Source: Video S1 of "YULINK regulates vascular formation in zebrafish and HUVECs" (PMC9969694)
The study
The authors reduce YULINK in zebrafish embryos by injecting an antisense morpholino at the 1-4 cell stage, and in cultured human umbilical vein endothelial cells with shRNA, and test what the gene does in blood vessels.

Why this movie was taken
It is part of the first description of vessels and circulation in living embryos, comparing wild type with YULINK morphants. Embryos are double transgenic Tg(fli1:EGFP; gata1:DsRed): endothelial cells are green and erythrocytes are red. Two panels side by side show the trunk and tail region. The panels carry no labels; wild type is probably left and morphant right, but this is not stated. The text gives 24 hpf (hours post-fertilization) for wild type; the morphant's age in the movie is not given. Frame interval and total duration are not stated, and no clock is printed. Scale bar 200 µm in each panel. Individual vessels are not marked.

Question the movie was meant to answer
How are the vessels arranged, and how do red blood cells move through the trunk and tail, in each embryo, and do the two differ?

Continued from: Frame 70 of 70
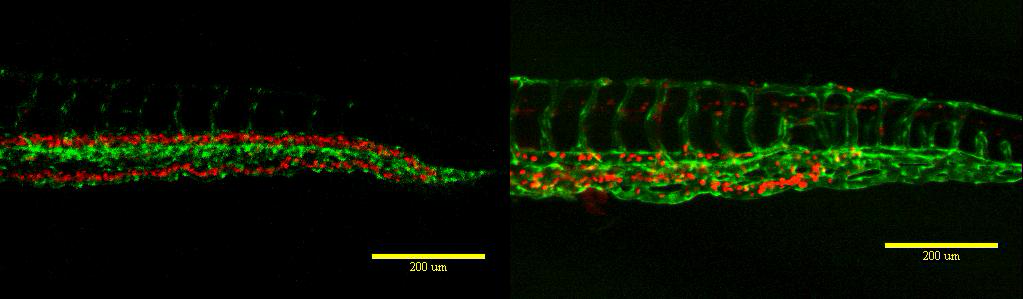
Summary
The heart drives erythrocytes tailward through the dorsal aorta, and they return through the ventral vein and its plexus; perfused intersegmental vessels and the dorsal vessel add side loops. Times are frame numbers because no interval is given.

In the right embryo, flow pulses about every 5.7 frames, very probably the heartbeat. Aortic steps swing from about 20 µm to roughly 100 µm per frame, and side-vessel cells average about 11 µm in the slow phase and 27 µm in the fast one. Erythrocytes climb some intersegmental vessels (5-16), run along the dorsal vessel in either direction and descend others (25, 34, 46, 65). A cross-link feeds one loop, which nearly stops while one erythrocyte sits in its entrance (37-45) and restarts when that cell moves (46-48). Blood turns back partway along the tail; the cluster there fills and drains unevenly, more slowly than the pulse (6-12, 34-42, 68-70).

In the left embryo, both main vessels stay crowded almost to the tail tip, and the aorta irregularly thins for single frames (15, 29, 47). Headward intersegmental and dorsal vessels carry cells repeatedly (1, 15, 39, 46, 49). Vessel layout stays fixed in both.

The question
The movie answers partly. Layout differs throughout (1-70): the left has two long main tracks, a band of endothelium with a few side channels between them and faint intersegmental vessels; the right has clear intersegmental and dorsal vessels, an irregular blood-filled cross-link and a broad meshed plexus, with an early turning point. Both perfuse side vessels. Directions are traceable only in the right; in the left, cells move too far between frames to match, so faster flow and a longer frame interval cannot be told apart.

Whether YULINK causes these differences is not answered: panels are unlabelled, ages unmatched, and there is one embryo each. Perfused intersegmental vessels suggest both are older than about 30 hpf [PMC6737902]. In other embryos blood settles into the aorta and most ventral vein by 48 hpf, from an earlier mesh [PMC10706262], so the right may be younger or delayed. YULINK morphants also had slower hearts at 2 dpf [PMC7798328], so flow differences need not start in the vessels.

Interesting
1. One erythrocyte at the cross-link entrance nearly halts a whole loop through a full pulse (37-45). I am fairly sure of the link between halt and slowing, less of the mechanism. Erythrocytes transiently occlude trunk vessels in normal embryos [PMC5747476]. Faster imaging with a plasma tracer would show whether plasma also stops.

2. The cross-link lies near mid-height, and the left embryo has a similar strand without visible blood cells. Venous sprouts normally reach the horizontal myoseptum as lymphatic precursors [PMC6737902], so the cross-link could be a misrouted sprout that joined the circulation. This is a guess. Lymphatic and venous reporters, time-lapse of sprouting, and labelled, age-matched siblings with mRNA rescue would test it.

3. In the right embryo, endothelium beyond the turn carries no moving erythrocytes in any frame. It may be a still unperfused sprouting front, poorly connected or plasma-filled; injected fluorescent dextran would tell. A row of DsRed-positive spots between its intersegmental vessels also stays fixed (1-70): trapped or leaked erythrocytes, or non-circulating signal. Confocal stacks, an erythrocyte stain and DsRed-negative siblings would distinguish these.

